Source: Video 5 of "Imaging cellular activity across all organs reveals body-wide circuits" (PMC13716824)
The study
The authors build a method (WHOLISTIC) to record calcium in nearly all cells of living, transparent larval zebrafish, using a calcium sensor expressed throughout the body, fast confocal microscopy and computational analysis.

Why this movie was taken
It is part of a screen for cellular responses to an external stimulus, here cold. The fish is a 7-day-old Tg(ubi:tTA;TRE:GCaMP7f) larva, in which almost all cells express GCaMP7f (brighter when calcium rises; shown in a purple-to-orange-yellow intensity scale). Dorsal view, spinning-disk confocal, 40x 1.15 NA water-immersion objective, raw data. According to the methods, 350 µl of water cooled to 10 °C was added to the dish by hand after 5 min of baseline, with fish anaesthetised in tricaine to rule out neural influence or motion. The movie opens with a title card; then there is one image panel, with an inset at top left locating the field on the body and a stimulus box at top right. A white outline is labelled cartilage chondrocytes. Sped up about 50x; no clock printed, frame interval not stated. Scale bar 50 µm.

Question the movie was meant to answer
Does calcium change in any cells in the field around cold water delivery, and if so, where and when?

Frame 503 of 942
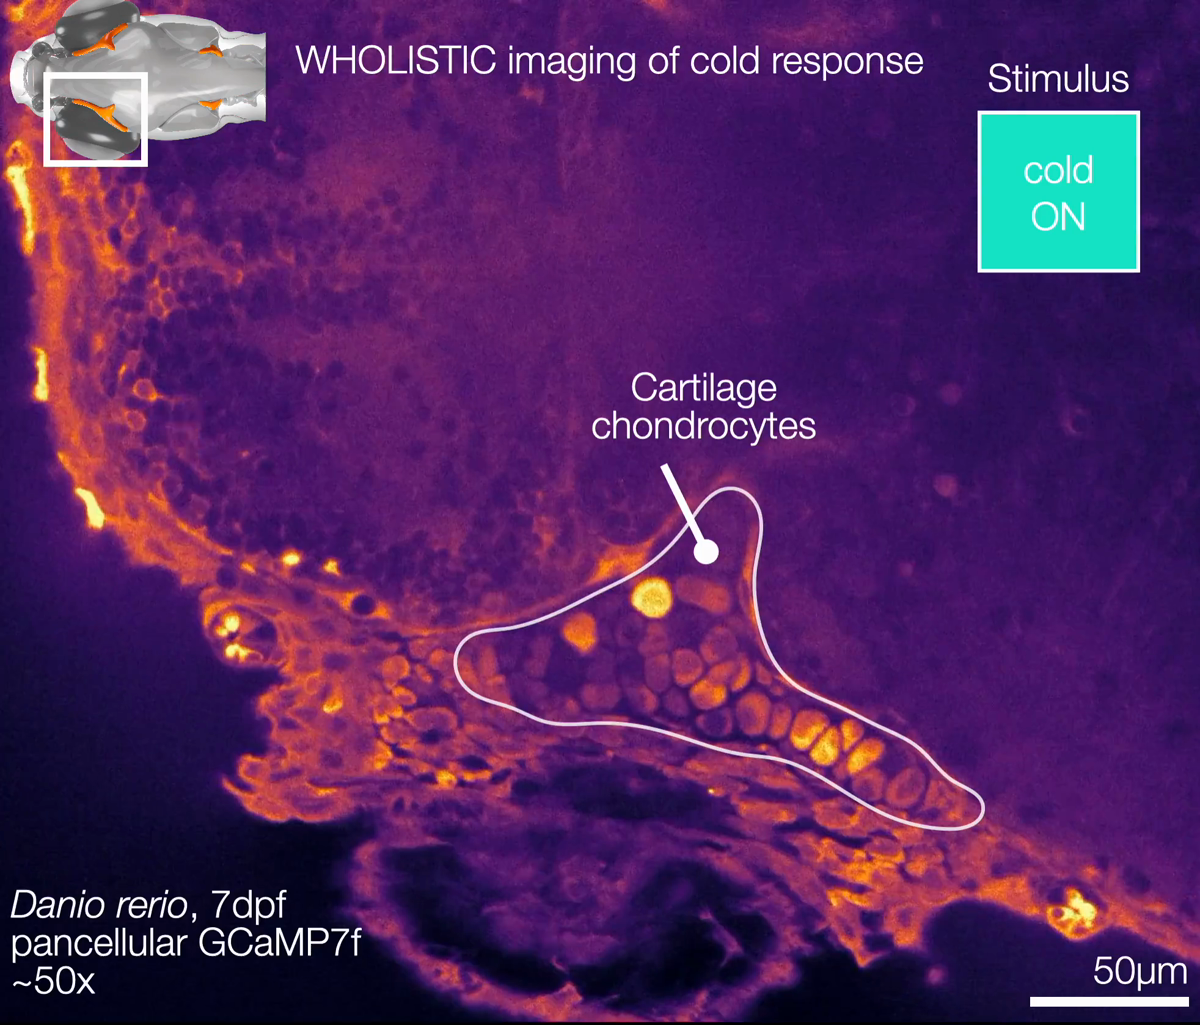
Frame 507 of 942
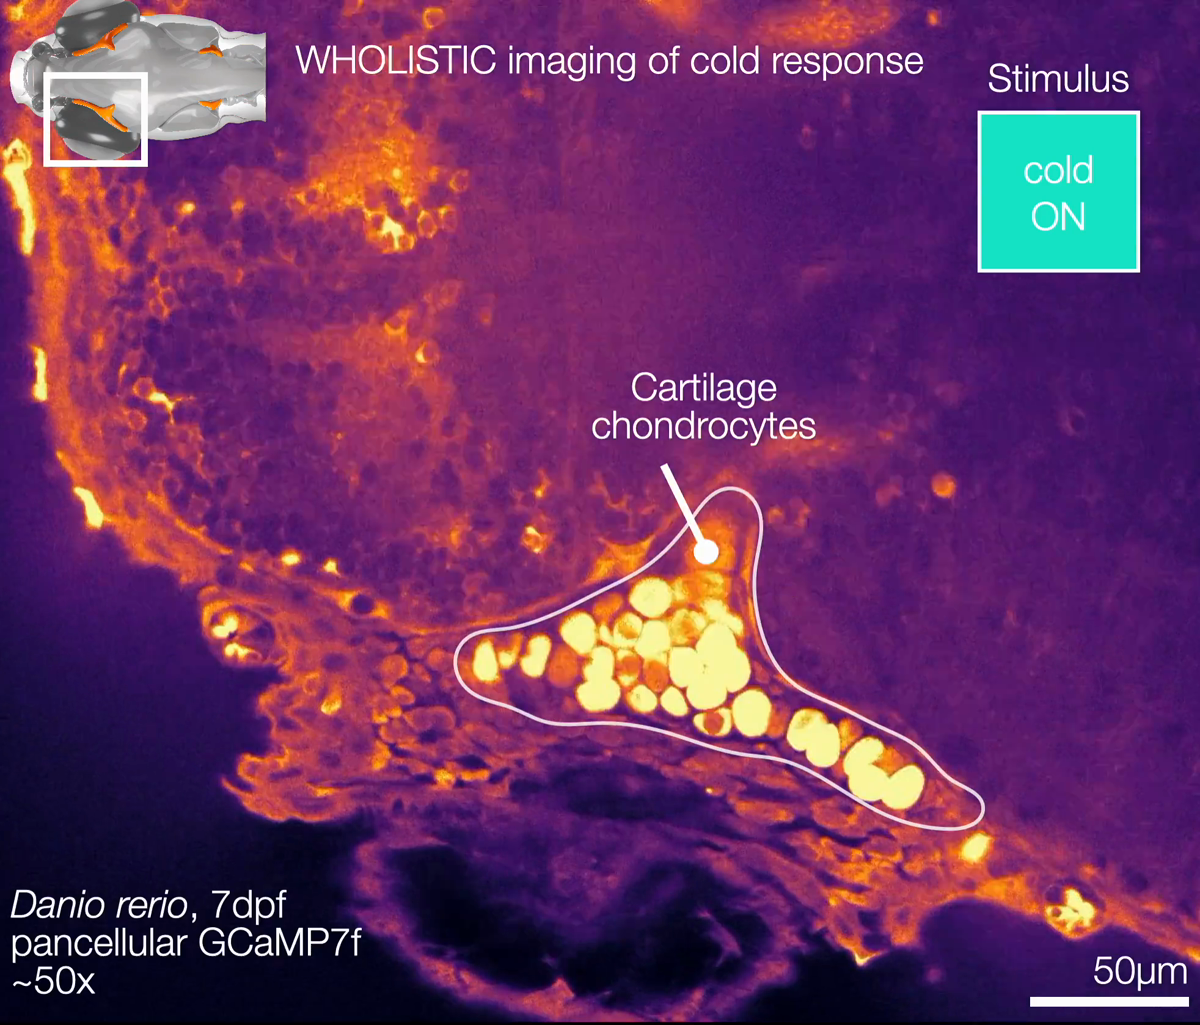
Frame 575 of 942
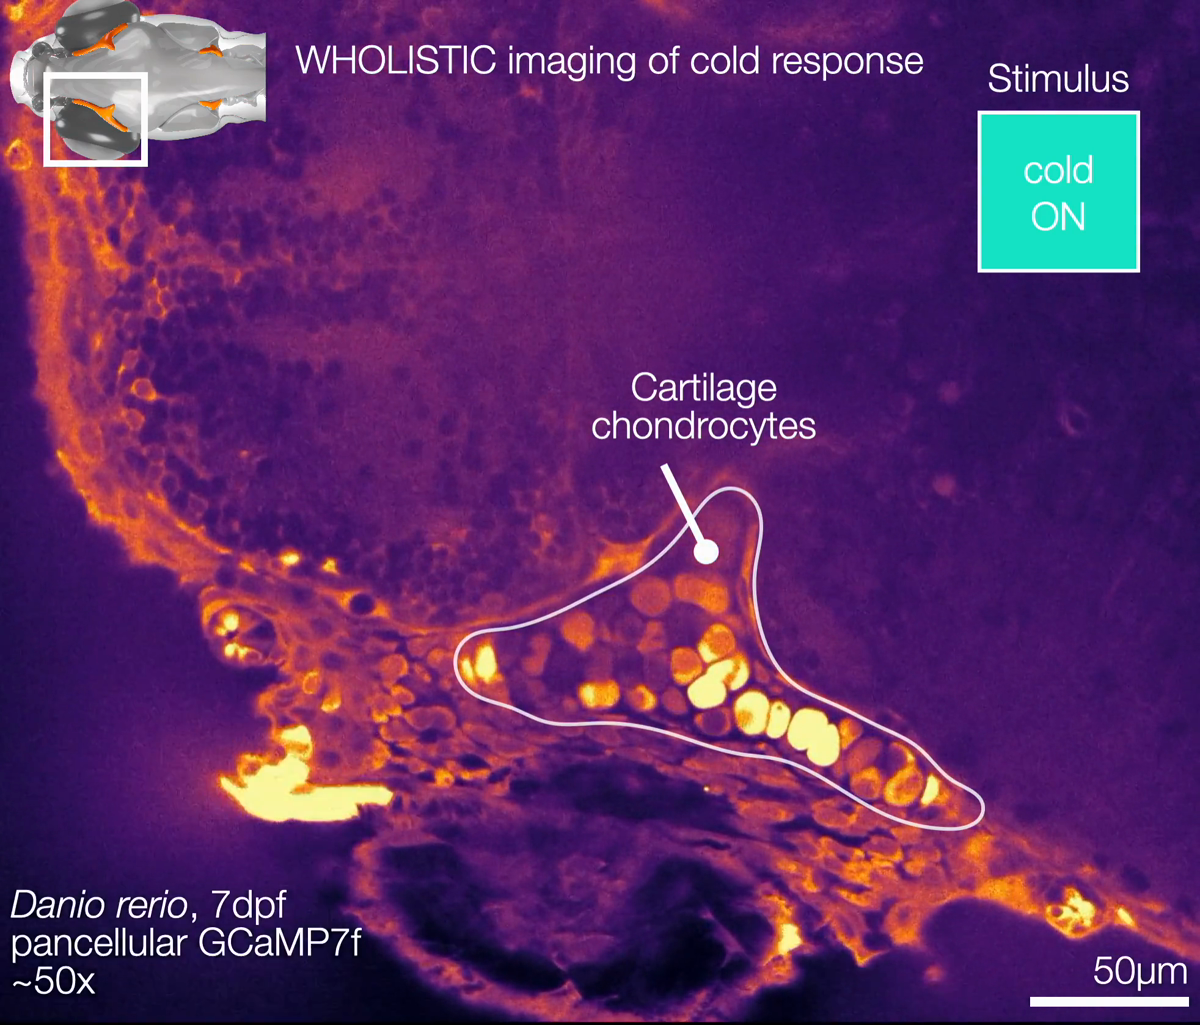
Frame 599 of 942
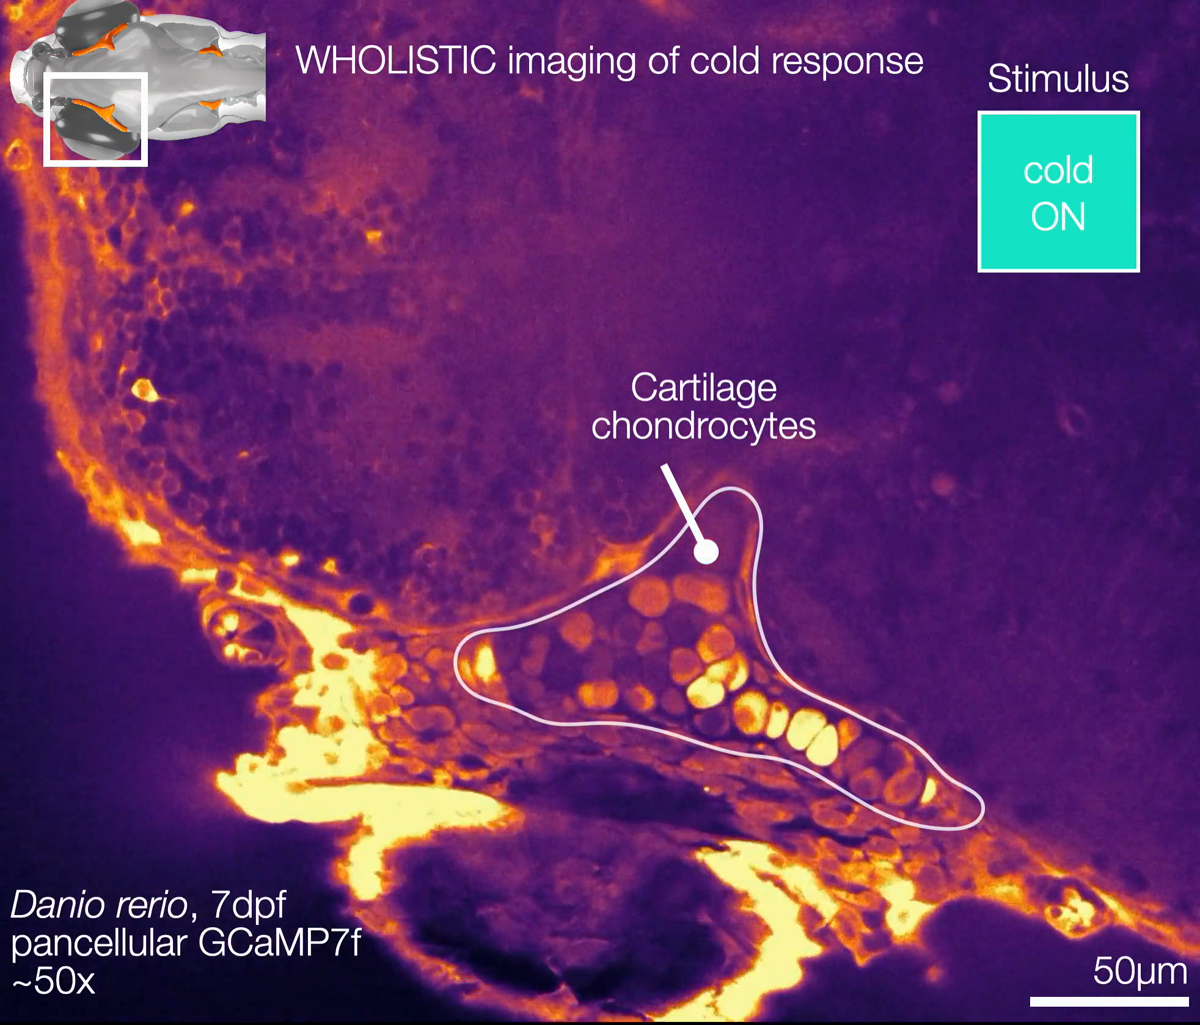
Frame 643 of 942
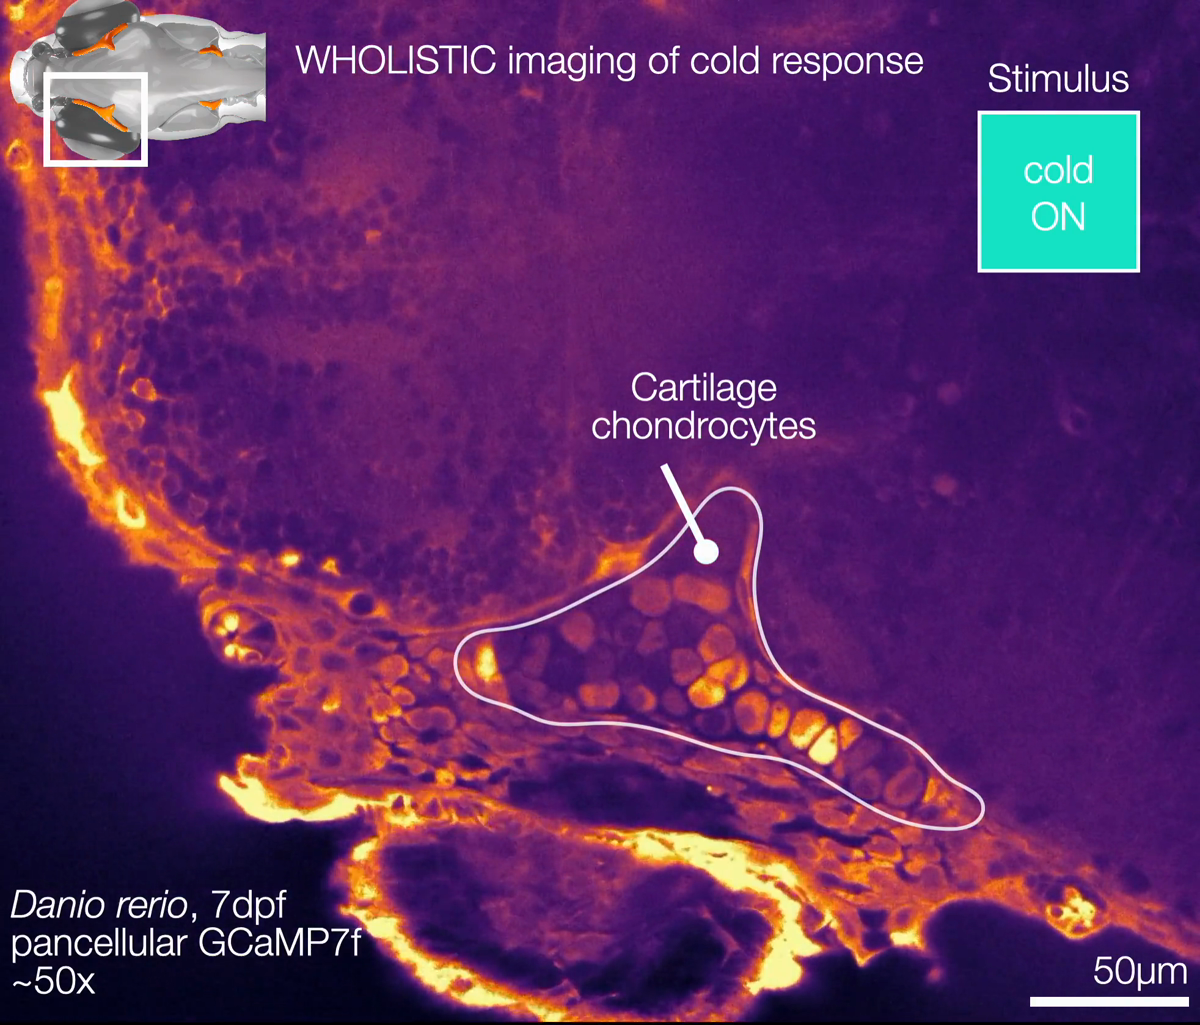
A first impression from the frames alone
Forebrain brightening and an eye shift accompany the collective rise, then recur just before a few chondrocytes re-fire. In the image where the chondrocytes saturate (507), broad forebrain patches brighten and the eye tissue shifts, despite tricaine. Around frame 671 the forebrain brightens again, more weakly, with another eye shift. By frame 697 the apex cell, one cell inside the head-side tip and cells at the tail-side junction are brighter than at 671. A stronger event with many cells and a weaker one with few suggests graded coupling. Movement may load the cartilage, nerves may drive it, or cold may trigger all three. This competes with direct cold sensing. Two coincidences cannot establish cause.

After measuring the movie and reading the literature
Some cartilage cells re-fire after a brain flash
In one anaesthetised fish larva given cold water, the brain brightened three times with shifts of the eye and head, and cartilage cells rose together after two of these three events (most cells the first time, a few the last time) but not after the weakest one.

The first reader's observation is real, but a missed event narrows its meaning. The experiments that would show cause cannot be run here, and the one natural test in the movie went against eye movement as sufficient cause.

Cold is marked on at frame 489. About five images later (image 507-509), the brain brightens broadly, the eye jumps roughly 9 px (~2.7 um), the head shifts 2.3 px, and 26 of 37 cartilage ROIs step up. Images are ~3.3 s apart (inferred), so order within this event is unresolved.

The brain flashes twice more, at 597 and 673, in much the same forebrain spots. At 673 the eye jumps; one image later 7 of 37 ROIs rise, four strongly. Slow decays and sharp outlines indicate calcium rather than refocusing. At 597 the brain step is the smallest; the eye then jumps ~5 px at 601 and again at 605, and 0 of 37 ROIs rise.

So both collective rises (2 of 2) accompany or follow a large brain step, but only 2 of 3 brain steps have one. Brain size and number of ROIs rank alike. Head shift does too, but only if the largest nearby step is taken, and eye shift does not. Three events in one fish cannot separate a threshold on brain drive from one on movement. Of the four strong re-firers, one was near saturation at 597 and three were only partly recovered, so the silence is imperfect evidence. Against any coupling, one re-firing cell also rose in baseline with no brain or motion event, and later eye drift left the cartilage silent.

My reading is that cooling provokes brain-and-movement episodes despite tricaine and that the late re-firing probably, but not surely, belongs to one. Direct cold sensing remains the stronger account of the first rise: the reviewer-version figure shows cold-locked responses in six fish, and two further fish responded little to room-temperature water. That control covers handling and flow, not movement or neural activity that cold itself causes. Methods give tricaine as the reason to exclude these; in this movie both are visible.

The passages and panels read report the collective rise only. The nearest paper opened shows cooling-evoked brain calcium surges in larval zebrafish; repeated events under tricaine, with movement and chondrocyte re-firing, were not found in the searches made. Head-shift and brain traces from the authors' other fish, aligned to chondrocyte onset, would test this directly.

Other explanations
1. Direct cold sensing by chondrocytes, with brain and movement as parallel effects. For: reviewer-version Extended Data Fig. 3b, cold-locked responses in 6 fish; in 2 more, room-temperature water gave little and cold gave strong responses. Against: does not by itself explain re-firing right after a brain event; that control does not cover movement provoked by cold. 55% for the first rise.

2. Neural or systemic drive without mechanics. For: response ranks with brain size; one-image lag at 677. Against: 597 had none, unless below threshold; no innervation evidence. 30% for the link.

3. Refractory or saturated cells hid a response at 597. For: of the four strong re-firers, one was at 244 of 255 and could not show a rise; the other three were at 145, 111 and 110, against 93, 91 and 85 before 677. Against: those three had room to rise and did not. Cannot be excluded; it weakens the exception.

4. Spontaneous firing or chance coincidence. For: at least one re-firing cell (tail-side) fires unprompted in baseline; three events only, noticed post hoc. Against: no other baseline or late image has two or more ROIs stepping together. 20%.

5. Focus or laser artefact. For: the head shifts. Against: same forebrain spots, gradual decays, selected cells rise while neighbours do not. <10%.

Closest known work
Nearest: PMC8996001 (opened by passages). Gradual cooling to 11 C causes a calcium surge in larval zebrafish pretectum and hindbrain and alters eye movements. Same: cooling raises brain calcium. Left as new: repeated brief forebrain events under tricaine, with movement, and chondrocytes rising with two of three.
PMC13716824 (source, opened by passages): same chondrocyte response to cold; brain events, movement and re-firing not described in what was read.
PMC12021083 (opened by passages): ultrasound evokes calcium oscillations in living zebrafish ceratohyal chondrocytes, TRPV4 implicated; no cold, brain or movement.
PMC11458748 (opened by passages): tricaine rapidly lowers forebrain activity, milder elsewhere; no cold. Its forebrain result makes the forebrain flashes here less expected.
Not opened, abstract openings only: PMC4121177 (tricaine fails to block directly evoked muscle contraction), PMC5579280 (cold spreading depolarization in locusts), PMC10298562 (TRPA1 and TRPM8 in human arthritic chondrocytes).

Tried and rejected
Apex cell against small baseline brain steps (rises of 8.3 at 409 and 6.9 at 433): circular-shift p about 0.05, post hoc, no rise at 845 (-0.5), so not claimed. Late correlations of several cells with brain steps (r up to 0.33) involve tiny changes and may be shared brightness; not used. Lead of brain or movement before 509: at 505 a slight right-brain rise, eye-rim shift and 0.32 px head step; too small to claim order. Whole-eye phase correlation is contaminated by the bright skin wave near 601, so block matching with clipped brightness was used; the skin wave may still add error at 601-605 (match scores 0.93-0.96). Eye matching at 509 is also poorer (0.71-0.91), so 8.6 px is approximate. Motion in the two other movies cannot test the link.

